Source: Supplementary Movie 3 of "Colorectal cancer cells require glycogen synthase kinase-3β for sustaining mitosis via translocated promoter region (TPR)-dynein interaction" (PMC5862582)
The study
The authors ask what the kinase GSK3β does during mitosis in human colorectal cancer cells. They inhibit it with small molecules (AR-A014418 or SB-216763) or deplete it with siRNA, and examine centrosomes, spindles, chromosomes and two candidate partner proteins, TPR and dynein.

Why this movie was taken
It is one of a set of four live recordings of the same cell line (mock, AR-A014418, SB-216763, GSK3β siRNA). This one shows HCT116 colon cancer cells stably expressing GFP-centrin 2 (green; centrin 2 is a centrosome marker) and treated with 25 µM SB-216763. Single panel, green channel only, laser-scanning confocal microscope, 60x objective. The legend gives "time interval, 16 hr; display rate, 1 frame/3 min", probably about 16 h filmed with one image every 3 min, but this wording is ambiguous. The methods say images were acquired 24 and 48 h after treatment; which applies here is not stated. No clock or scale bar is visible in the frames supplied.

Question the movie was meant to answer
How do the GFP-centrin 2 signal and the cells carrying it behave over time under this inhibitor?

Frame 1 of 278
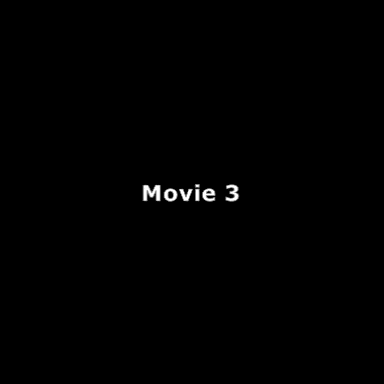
The system is a population of HCT116 colon cancer cells, whose centrosomes organise the microtubules that pull chromosomes apart. Each centrosome is built around centrioles, and centrin 2, a small calcium-binding protein, sits inside them, so GFP-centrin 2 should mark each centriole as a tiny point over a diffuse pool in cytoplasm and nucleus. Normally a cell in G1 has two centrioles, duplicates them once in S phase, and enters mitosis with two centrosomes. These separate to form the spindle poles, the cell rounds up, and each daughter inherits one centrosome.

GSK3β is a kinase known from other work to act at spindles and centrosomes, where it influences microtubule dynamics and motor-driven transport. SB-216763 competes with ATP at its active site, and also blocks the closely related GSK3α. The experiment asks whether cells lacking this activity keep two poles and divide in two, or instead gain or scatter centrin foci, stall in mitosis, divide abnormally or die. Centrin alone cannot show the chromosomes or spindle fibres, and extra foci need not all be true centrosomes.

The cells' state is still unknown: this frame is only the title card, so it gives no baseline for centriole number, cell shape or mitotic stage.

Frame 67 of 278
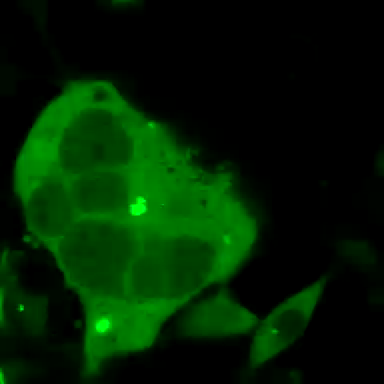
The drug-treated population includes what looks like one giant, multinucleate cell. About six rounded compartments with little GFP-centrin, probably nuclei of unequal size, lie within brighter cytoplasm that has no clear boundaries dividing it. Such a cell could form when chromosomes fail to segregate and nuclear envelopes reform around scattered groups, or when cytokinesis fails repeatedly. Cell fusion or tightly packed, overlapping cells remain possible, and the origin was not seen here.

The giant cell carries two large centrin bodies, one lobed and among the nuclei, the other near its lower end, plus a few fainter foci. The small spindle-shaped neighbour has one nucleus and a single small focus beside it, as expected for an ordinary interphase centrosome. The large bodies are far bigger than a centriole pair, so they may be clustered extra centrosomes or aggregates of overexpressed GFP-centrin. Failed divisions would retain centrosomes as well as nuclei. Without an untreated or earlier view, this cannot yet be attributed to GSK3 inhibition.

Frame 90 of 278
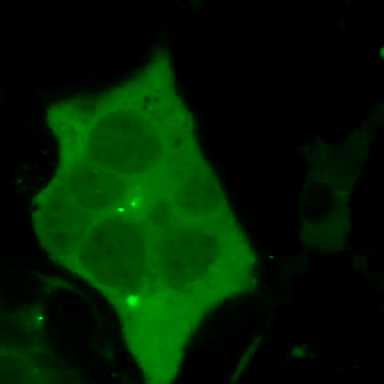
The giant cell stays in interphase, since its nuclei remain separate and dark and it neither rounds up nor divides. It behaves as one unit: its edges pull into long corners while the nuclei largely keep their arrangement and no boundary appears between them. That strengthens the case for one multinucleate cell over a packed group. I now count about seven nuclei, including a very small one near the centre, a size spread that fits uneven chromosome segregation in an earlier division that was not filmed.

The lobed centrin body among the nuclei resolves into several small foci, with two prominent now. This favours clustered centrioles over one solid aggregate, although drifting focus could also hide or reveal foci. Their central position is where microtubules and dynein typically hold interphase centrosomes. The lower body stays compact but looks smaller, and could still be an aggregate.

Small neighbours crawl past; one beside the giant cell's lower end is lost from view, its fate unclear.

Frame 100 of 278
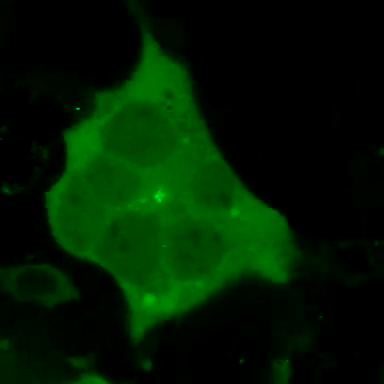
The giant cell remains in interphase and remodels its edge. It first pulls in its long lower tail and upper tip, becoming compact, then pushes out a new upper process and side corner within a few frames. This suggests that adhesions release under actomyosin tension and new protrusions form elsewhere, so its motility survives despite the abnormal nuclear content. It is not mitotic rounding: the large nuclei keep their dark outlines and arrangement, moving with the cell.

The central centrin pair holds its place among the nuclei until the shape changes, then appears as a cluster of small points with a fainter trail. Other faint foci show beside the right-hand nuclei. The small central nucleus becomes indistinct at the same time, so a shift in focal plane probably explains much of this, rather than new centrioles or cluster break-up. Several points at one site still fit extra centrioles held together. The lower body fades and returns, so its earlier apparent shrinkage was probably also focus.

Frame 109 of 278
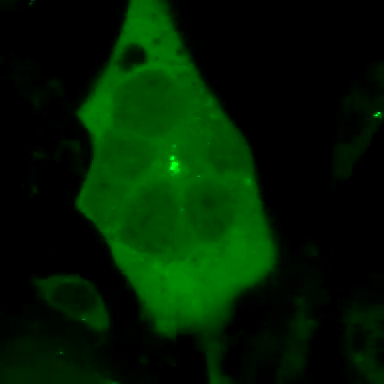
The giant cell stays in interphase and stretches along one axis. It gives up its side corner and lower tail, then spreads a broad, nucleus-free lobe with a new thin tail below, while its upper process widens. The nuclei shift upward with the central centrin cluster, as expected if cytoskeletal links keep them together.

That cluster first loosens into scattered points, then appears as a tight, bright stack of several foci between the nuclei. Microtubules and dynein may be drawing centrioles together, but tilt or focus could do the same. Either way, the foci show no sign of dispersing to separate poles. The lower body persists through most of the interval, then is lost from view, probably out of focus.

A round vacuole, darker than the nuclei, forms beside the upper nucleus. It appears small, becomes two-lobed, then larger and rounder, suggesting that fluid-filled compartments, perhaps macropinosomes or swollen endosomes, fuse. Whether this reflects stress or the drug is unclear.

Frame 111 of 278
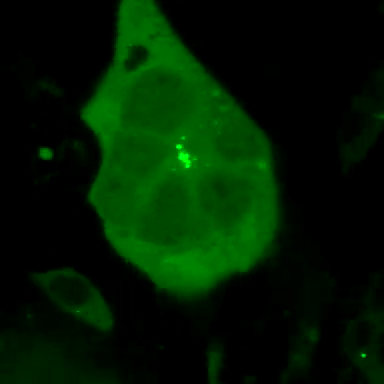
The giant cell retracts its lower lobe, mostly within the last frame step. The lobe first shortens slightly with its tail still attached. Its margin then draws up into a blunt, rounded end with a brighter ridge, probably thickened cytoplasm, while the right flank bulges. This fits rear adhesions giving way under actomyosin tension. A tail fragment now lies beyond a dark gap; it may have torn off, or a thin connecting strand may be out of focus.

The cell still shows no sign of mitotic entry: the upper process stays extended, and the nuclei persist, shifting sideways with the centrin cluster. That cluster remains a compact group of several foci with small satellites, so the retraction does not scatter it. Fainter points now show near the upper right margin, but could be centriolar satellites, aggregates or material newly in focus.

The vacuole turns irregular, then appears smaller, so its earlier enlargement was not sustained; deformation or focus could explain this.

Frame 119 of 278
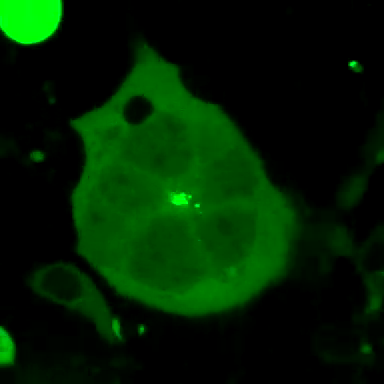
The giant cell reverses its direction of travel. Its lower end shortens briefly, then spreads into a broad, smooth front, while the upper process thins and draws in, mostly over the last few frames. Nuclei, vacuole and centrin cluster all move toward the new front, suggesting that actomyosin and the cytoskeleton carry the cell's contents as one unit. The nuclei remain distinct, so this is still migration, not mitotic rounding.

The centrin cluster tightens from a loose chain of foci into a dense body with one or two satellites. This fits dynein-driven gathering of extra centrioles, but tilt or signal saturation could also merge the points. The fainter foci near the upper right margin disappear, so they were probably transient or passing through focus.

The vacuole fades, then returns round and sharp, so its apparent shrinkage was probably deformation or focus.

A very bright, smooth, round cell moves into view. It could be mitotic or dying and detached; no centrin foci can be resolved within it.

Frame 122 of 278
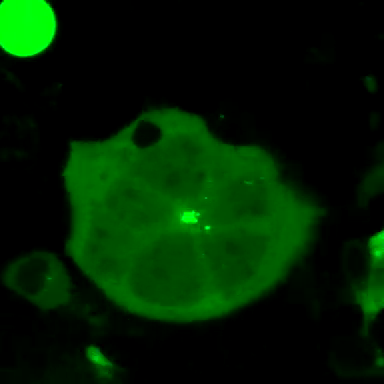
The giant cell finishes withdrawing its upper process, mostly in the last frame step, and becomes broad and nearly round. Its lower margin hardly advances while its flanks widen and a new corner forms on the right, so it is redistributing cytoplasm sideways rather than continuing the reversal. Rear adhesions probably gave way under actomyosin tension. The vacuole turns angular as the process collapses around it, showing that it is deformable.

The rounder outline is not mitotic rounding: the large nuclei persist, arranged like petals around the centrin cluster, as expected if one microtubule-organising centre holds them together. The cluster briefly shows several satellites, then looks dense with one prominent satellite. Faint points appear among the right-hand nuclei, but a single frame cannot separate new foci from material entering focus.

The small neighbour retracts its tail and moves away, with a centrin focus now visible at its nucleus. The bright round cell stays smooth and undivided, so its state remains unresolved.

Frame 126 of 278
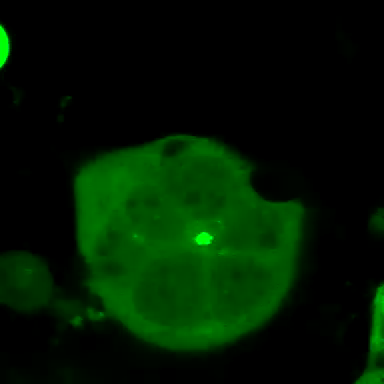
The giant cell remains in interphase and gathers itself into a more compact form while drifting downward. It loses its right corner first, then rounds off its upper left corner in the last step, as expected when adhesions release under cortical tension. Dark spots inside the nuclei, probably nucleoli that exclude GFP-centrin, become clearer; their persistence argues against mitotic entry.

The upper right margin deepens into a smooth, round hollow with a faint outer rim. This could be a fluid-filled compartment at the surface, or an unlabelled body pressing on the cell. The older vacuole shrinks and flattens against the upper edge, by collapse, emptying or leaving focus.

The centrin cluster becomes one dense body. Its satellite fades only in the last step, while a weaker focus emerges among the left-hand nuclei, so tilt or focus could explain the exchange.

The small neighbour rounds up and its nuclear outline disappears early, around one focus that later dims. Mitotic entry or detachment is possible, but no two poles appear.

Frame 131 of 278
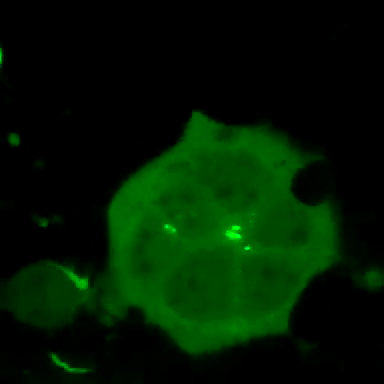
The giant cell stays in interphase and resumes spreading, ending its compaction. Its nuclei and nucleoli persist while the whole cell shifts to the right. A lobe on the left flank bulges and then flattens, and from the middle of the interval new corners form above and below, with a smooth concave edge between two anchored points at lower right. This fits cortical tension between new adhesions, although an unlabelled neighbour could press there. The hollow at upper right stays round, while the older vacuole nearly vanishes.

The dense centrin body holds for two frame steps, then loosens into several distinct foci plus a satellite, so it was an unresolved cluster rather than one solid aggregate. The focus among the left-hand nuclei almost disappears, then returns brighter as a doublet. A second centriole pair moving in and out of focus is likelier than new assembly; with the nuclei intact, the two sites are not spindle poles.

The round small neighbour shows one focus, then loses it, without dividing. Bright curved strands beside it are probably membrane or cell fragments rather than centrosomes.

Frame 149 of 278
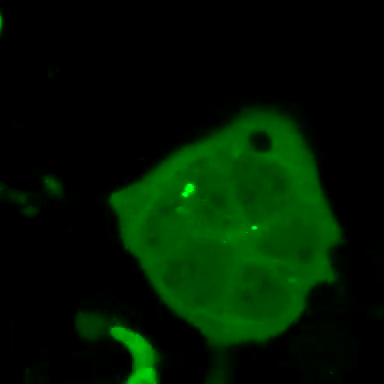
The giant cell stays in interphase, but its centrin foci no longer gather mainly at one centre. The focus among the left-hand nuclei is already brighter at the first step and stays dominant, though it dims briefly near the end. The central cluster tightens once, then opens into a string of small points reaching between the right-hand nuclei, with only one bright point left there. This weakens my earlier idea of a single organising centre. Extra centrioles may be losing cohesion or moving along microtubules, but focus could shift their relative brightness. With nuclei and nucleoli intact, these are not spindle poles.

The cell draws in its upper process after a brief thin extension, trails and narrows a lower tail, and sharpens a left corner, so adhesion turnover continues.

The small neighbour divides, so its earlier rounding was mitotic entry. Its nucleus-free body elongates, then a furrow pinches it into two lobes 15 frames after the nuclear outline vanished, about 45 min at 3 min per frame. The lobes briefly look more broadly joined, then separate. A centrin focus shows first in one daughter and later in the other, as if each inherited a centrosome; chromosome segregation cannot be judged. A bright, vacuolated neighbour slides against them, and the daughters shrink from view one after the other, probably leaving the focal plane. The drug therefore does not stop every cell from dividing. The very bright round cell passes through undivided.

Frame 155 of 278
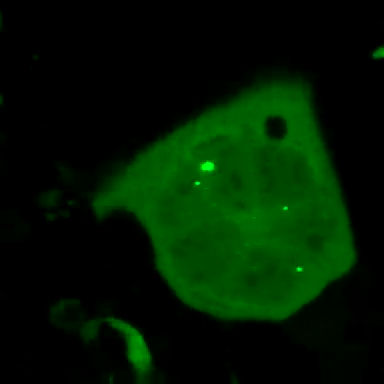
The giant cell stays in interphase, with large nuclei and nucleoli intact, while its centrin now marks at least four separate sites. The dominant cluster among the left-hand nuclei changes from several lobes to one dense body, mostly in the last two steps. A satellite below it and a focus near the lower right nucleus first show as smears, then sharpen; the latter vanishes for one step before returning. They were therefore probably existing foci entering the focal plane rather than newly assembled ones. The right-hand point persists as the string beside it fades. These well-separated sites strengthen the case against a single organising centre, but cannot show whether each nucleates microtubules.

The cell spreads its upper end into a broad lobe and smooths its ragged right edge. Its left corner extends a thin process that seems to touch nearby fragments, then shortens into a wider corner above a new concave margin, as expected from protrusion followed by contraction between adhesions. The upper vacuole persists, so it is now a stable compartment.

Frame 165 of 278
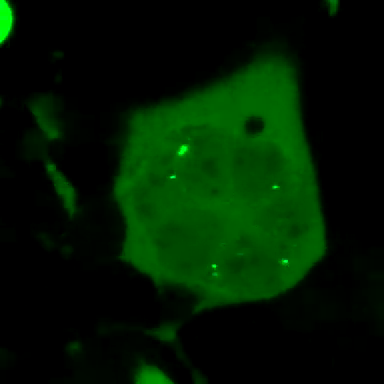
The giant cell stays in interphase, with nuclei and nucleoli intact, while its centrin sites spread a little further apart. The dominant cluster loosens from one dense body into a bright focus with small satellites, then looks compact and finally two-lobed. From mid-interval the gap to the focus below it widens by roughly half. This drift is more consistent than the brightness flicker and suggests weak cohesion or separate microtubule-based pulling, though tilt could contribute. The lower right focus briefly splits into two points, as a centriole pair would. The right-hand point vanishes for several steps and returns, so it was probably out of focus. Another site between the lower nuclei shows as one point in the second-to-last step and as a doublet in the last; it too may be existing centrioles entering focus.

The cell withdraws its left corner over the first few steps, and spreads a shoulder at upper left near the end. Below, a thin, dim lobe with a dark hollow appears and leaves branching strands. This could be a retracting edge or a neighbour in contact.

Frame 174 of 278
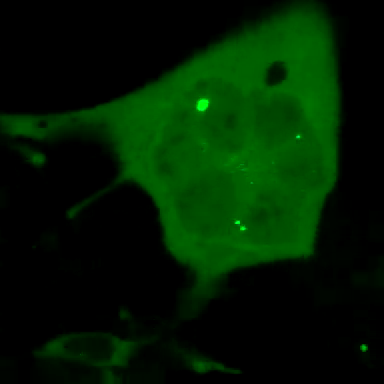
The giant cell, still in interphase with nuclei intact, polarises again: its broad upper end advances and its nuclei and centrin sites travel with it. From the upper left shoulder a thin bridge appears by the second step, then widens into a long arm, as expected from new adhesion and cytoplasmic flow, although it could include a contacted neighbour. The left corner, at first against a fragment, is left with a thin, knobbed strand, probably a retraction fibre. Below, the strands become a tapering tail, so the earlier dim lobe was probably this cell's own trailing edge.

The dominant centrin cluster enlarges and becomes lobed, then rounds into one dense body, suggesting regathering or tilt. The focus beneath it fades, the lower right focus disappears, and the lower doublet vanishes before returning, as focus changes would produce. Fine specks now persist between the nuclei, where the earlier cluster lay; centriolar satellites, small aggregates or out-of-focus centrioles could explain them.

A small neighbour reappears with one nucleus and one focus.

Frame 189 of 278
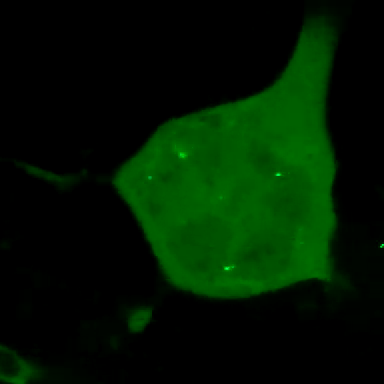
The giant cell abandons its upward advance and shifts down, remaining in interphase with its nuclei and nucleoli still visible. Its left arm thins first, becoming a fine strand by mid-interval that is barely joined to the corner at the end. This fits a retraction fibre and supports the arm having belonged to this cell. The lower tail is absorbed early; the upper end then narrows into a process while the lower margin rounds outward. Nuclei and centrin sites move down together, as expected if the cytoskeleton couples them.

The dominant centrin cluster stays dense for most of the interval, then resolves into several points and, in the last step, abruptly dims to a small focus with a faint halo as another focus appears near the left corner. The lower site has already brightened one step earlier, while the cluster was still bright, so the two do not simply exchange as one tilt would predict. Each probably drifts through focus on its own, which is likelier within one step than disassembly or new centrioles. The upper vacuole shrinks and fades, either emptying or leaving focus, so my calling it stable was premature.

The small neighbour briefly shows two centrin foci, within the normal range, before moving away.

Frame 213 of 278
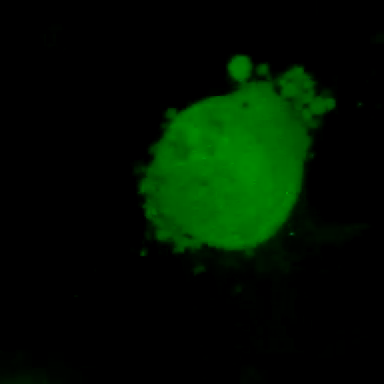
The giant cell collapses within the last two frame steps, about 6 min at 3 min per frame, probably beginning to die. Until then it stays migratory: it withdraws its upper process and then its left strand, and stretches between a new upper process and a lower left tail, with large nuclei still outlined. In the first step of the collapse the upper process retracts into blebs and most nuclear outlines fade while the tail is still attached. In the second the tail is gone and the cell rounds, its section about 40% smaller than before, with blebs and vesicle clusters along its left side and where the upper process was. This fits apoptosis, in which actomyosin contraction drives blebbing. In blood cells that fail cytokinesis, extra centrosomes are needed to trigger such death (PMC11524169); whether that applies here is unknown. Because the outlines fade before the cell is round, envelope failure probably contributes, although the nuclei may also be rising out of focus. Mitotic entry with blebbing is possible, but no spindle poles appear.

Before the collapse, the upper left cluster splits into two points, then vanishes, while the lower site swells into a lobed mass and shrinks again. Fine specks lie between the nuclei, with one bright focus appearing among them late. As the collapse starts, a bright round body far larger than a centriole shows at the right margin for one frame, perhaps a bleb or extruded aggregate. Afterwards only faint points remain, so the centrioles may have left focus or broken down. Drug causation remains unproven.

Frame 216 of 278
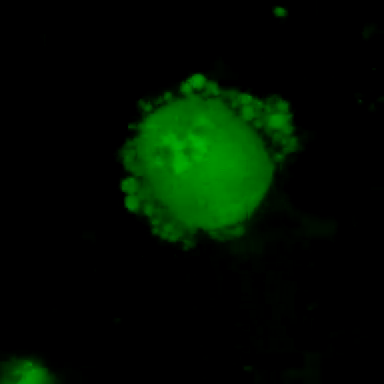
The giant cell keeps collapsing, which strengthens the case for death, probably apoptosis. Its smooth body shrinks and rounds at each step, with the biggest drop in the first, while blebs and vesicle clusters multiply until they surround most of it. Actomyosin contraction probably squeezes cytoplasm out wherever the membrane detaches from the cortex. The large round bleb at the top is replaced by smaller ones, so blebs are still remodelling.

Inside, bright patches condense around small dark hollows near the upper left, perhaps crowded cytoplasm between vacuoles or nuclear fragments. Elsewhere GFP-centrin looks nearly uniform, as leaky nuclear envelopes would allow, although rounding could also have moved the nuclei out of the optical section.

Two centrin foci briefly lie on opposite sides; the upper one then disappears, and the lower one is gone by the end. With no furrow and continuing shrinkage, they are more likely displaced centrioles than spindle poles, though centrin alone cannot exclude mitotic death. Another cell enters at lower left, briefly showing a small focus.

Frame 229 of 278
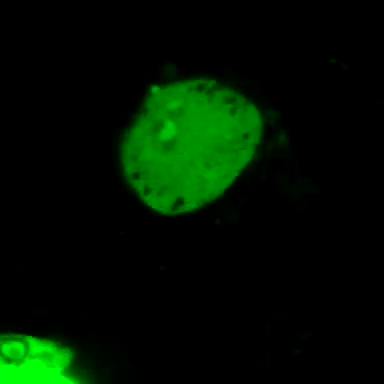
The giant cell stops blebbing and settles into a smooth, rounded body that no longer shrinks, so my case for rapid apoptotic fragmentation is weaker. Its blebs thin out first, few remain by mid-interval, and then almost none; they may have been pulled back as the actomyosin cortex reattached to the membrane, or shed. The body keeps its GFP-centrin, so the plasma membrane has probably not ruptured. The large nuclei do not reappear, and the signal stays nearly uniform. A slow death or a prolonged, abnormal mitosis would both fit, but no furrow or paired centrin poles appear.

Small dark vacuoles then accumulate just beneath the surface, mostly at opposite ends, suggesting membrane stress or swollen endosomes. The bright patches around hollows fade and return twice, probably through focus, and are too broad for centrioles. The bright point at the upper left margin could be a bleb remnant.

The very bright cell at lower left spreads into view, carrying a ring-bounded compartment with GFP-containing material inside, perhaps a vacuole or engulfed fragment.

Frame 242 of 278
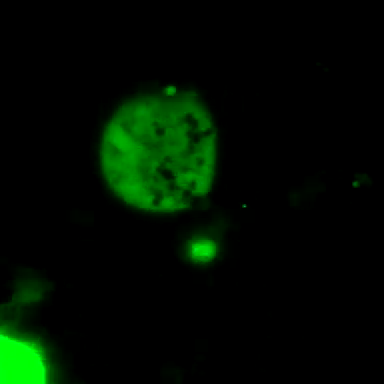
The giant cell deteriorates further, which favours slow death over prolonged mitosis. Dark vacuoles spread from beneath its surface into the lower cytoplasm, then through the middle and right side, where they merge into irregular hollows by the end. Swollen endosomes, ER or mitochondria under failing ion and energy balance could produce this, although some irregular hollows might be clumped chromatin excluding GFP-centrin. The body becomes rounder but keeps its size for most of the interval; only in the last two steps does its section shrink, by about 15%, and dim. Renewed shrinkage or a tilt away from the optical section could both explain that.

Broad bright patches persist on the left through several steps, suggesting crowded cytoplasm between compartments rather than a focus artefact alone. Late on, the right flank flattens and the lower right margin frays beside faint material, perhaps local membrane loss. Most GFP-centrin is still retained, so general rupture is unlikely. No furrow or clear centrin poles appear.

A small vacuolated body drifts in below, fades, and a bright one later appears nearer the cell; these could be apoptotic fragments, but their source was not seen.

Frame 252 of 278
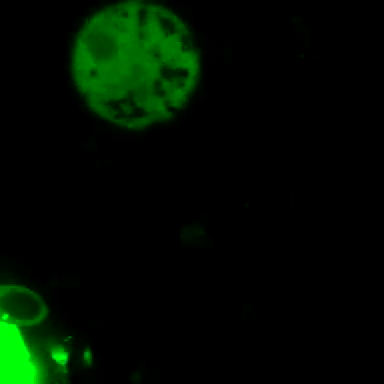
The giant cell moves well away from its earlier position as a smooth, rounded body, probably because it is now weakly attached. Its optical section first becomes smaller with a blurred right flank, then full, round and slightly larger by the end. The cell therefore probably rolled or changed height, and my suggestion of local membrane loss was premature. It still retains its GFP-centrin, so gross rupture is unlikely.

From mid-interval its hollows keep a similar angular pattern, mainly below and along the right side. Such stability could fit clustered swollen organelles in a dying cell, but condensed chromosomes excluding GFP-centrin would also look like this, so prolonged abnormal mitosis remains possible. A smoother, dim compartment at upper left, briefly beside a bright sliver, could be a vacuole or nuclear remnant. No furrow or paired centrin poles appear.

At lower left, a thin-rimmed compartment with a dark interior and a nearby focus could be a small interphase cell with its nucleus and centrosome, while the very bright neighbour appears lobed beside detached pieces, suggesting fragmentation.

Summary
Centrosomes, marked by GFP-centrin 2 in their centrioles, organise microtubules and normally form two spindle poles. This drug-treated population includes a giant cell with about seven unequal nuclei, a state that could follow failed chromosome segregation or cytokinesis, though its origin was not filmed. Imaging starts at frame 67, after a title card; times below count from there at 3 min per frame, the likely but unconfirmed rate. The giant cell stayed in interphase and crawled by repeatedly extending and withdrawing processes, carrying its nuclei along. Its main centrin cluster lay among the nuclei at frame 111 (2.2 h), but by frames 149–189 (4.1–6.1 h) foci lay at several separate sites. Meanwhile a small neighbour rounded up (frame 123), then cleaved in two about 45 min later (frame 138, 3.6 h). Between frames 211 and 213 (7.2–7.3 h) the giant cell lost its nuclear outlines, rounded and blebbed. Blebbing subsided by frame 229 (8.1 h), and dark hollows then accumulated within a detached-looking, GFP-retaining body until frame 252 (9.3 h), after which it left view. Slow death is my leading explanation; prolonged abnormal mitosis remains possible.

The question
This movie answers partly. Under SB-216763, one giant multinucleate cell carried more centrin foci than the two to four centrioles of a normal cycling cell, with at least six resolvable points around frames 134–136. Foci shifted between clustered and separated arrangements, although focal drift prevents reliable counts. The cell stayed in interphase for most of the recording, then rounded and deteriorated (frames 211–252) without visible division or clear spindle poles. Small neighbours often showed one or two foci, and one divided, with a focus seen in each daughter at different times, much like the cell in the mock-treated recording of this set. The inhibitor therefore did not block division in every cell. How the giant cell arose, whether every focus is a centriole, and whether GSK3β inhibition is responsible cannot be decided without its earlier history and many more treated and control cells.

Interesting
First, the centrin sites spread apart during interphase (frames 111 to 189). Extra centrosomes may lose cohesion or be pulled to different nuclei. I am moderately sure of the spread, less of its cause. Z-stacks with pericentrin, rootletin and microtubule markers, plus dynein inhibition, would test it.

Second, the giant cell repeatedly repolarised while its nuclei moved together (frames 111 to 189), and a small neighbour divided beside it. The drug's effect may therefore vary between cells, or the giant cell may predate it. I am confident of the motility and the cleavage, unsure how accurately chromosomes segregated. Filming H2B-marked cells from the moment of drug addition would test this.

Third, blebbing subsided, then hollows accumulated while GFP-centrin was retained (frames 213–252). This could be vacuolating death rather than rapid apoptotic fragmentation, or mitotic arrest with chromosomes excluding GFP. In blood cells that fail cytokinesis, extra centrosomes are needed to trigger caspase-2 death (PMC11524169), a possible but untested link. I am confident of the sequence, but not the cell state. Live H2B imaging, a caspase reporter, propidium iodide and organelle dyes would separate these.

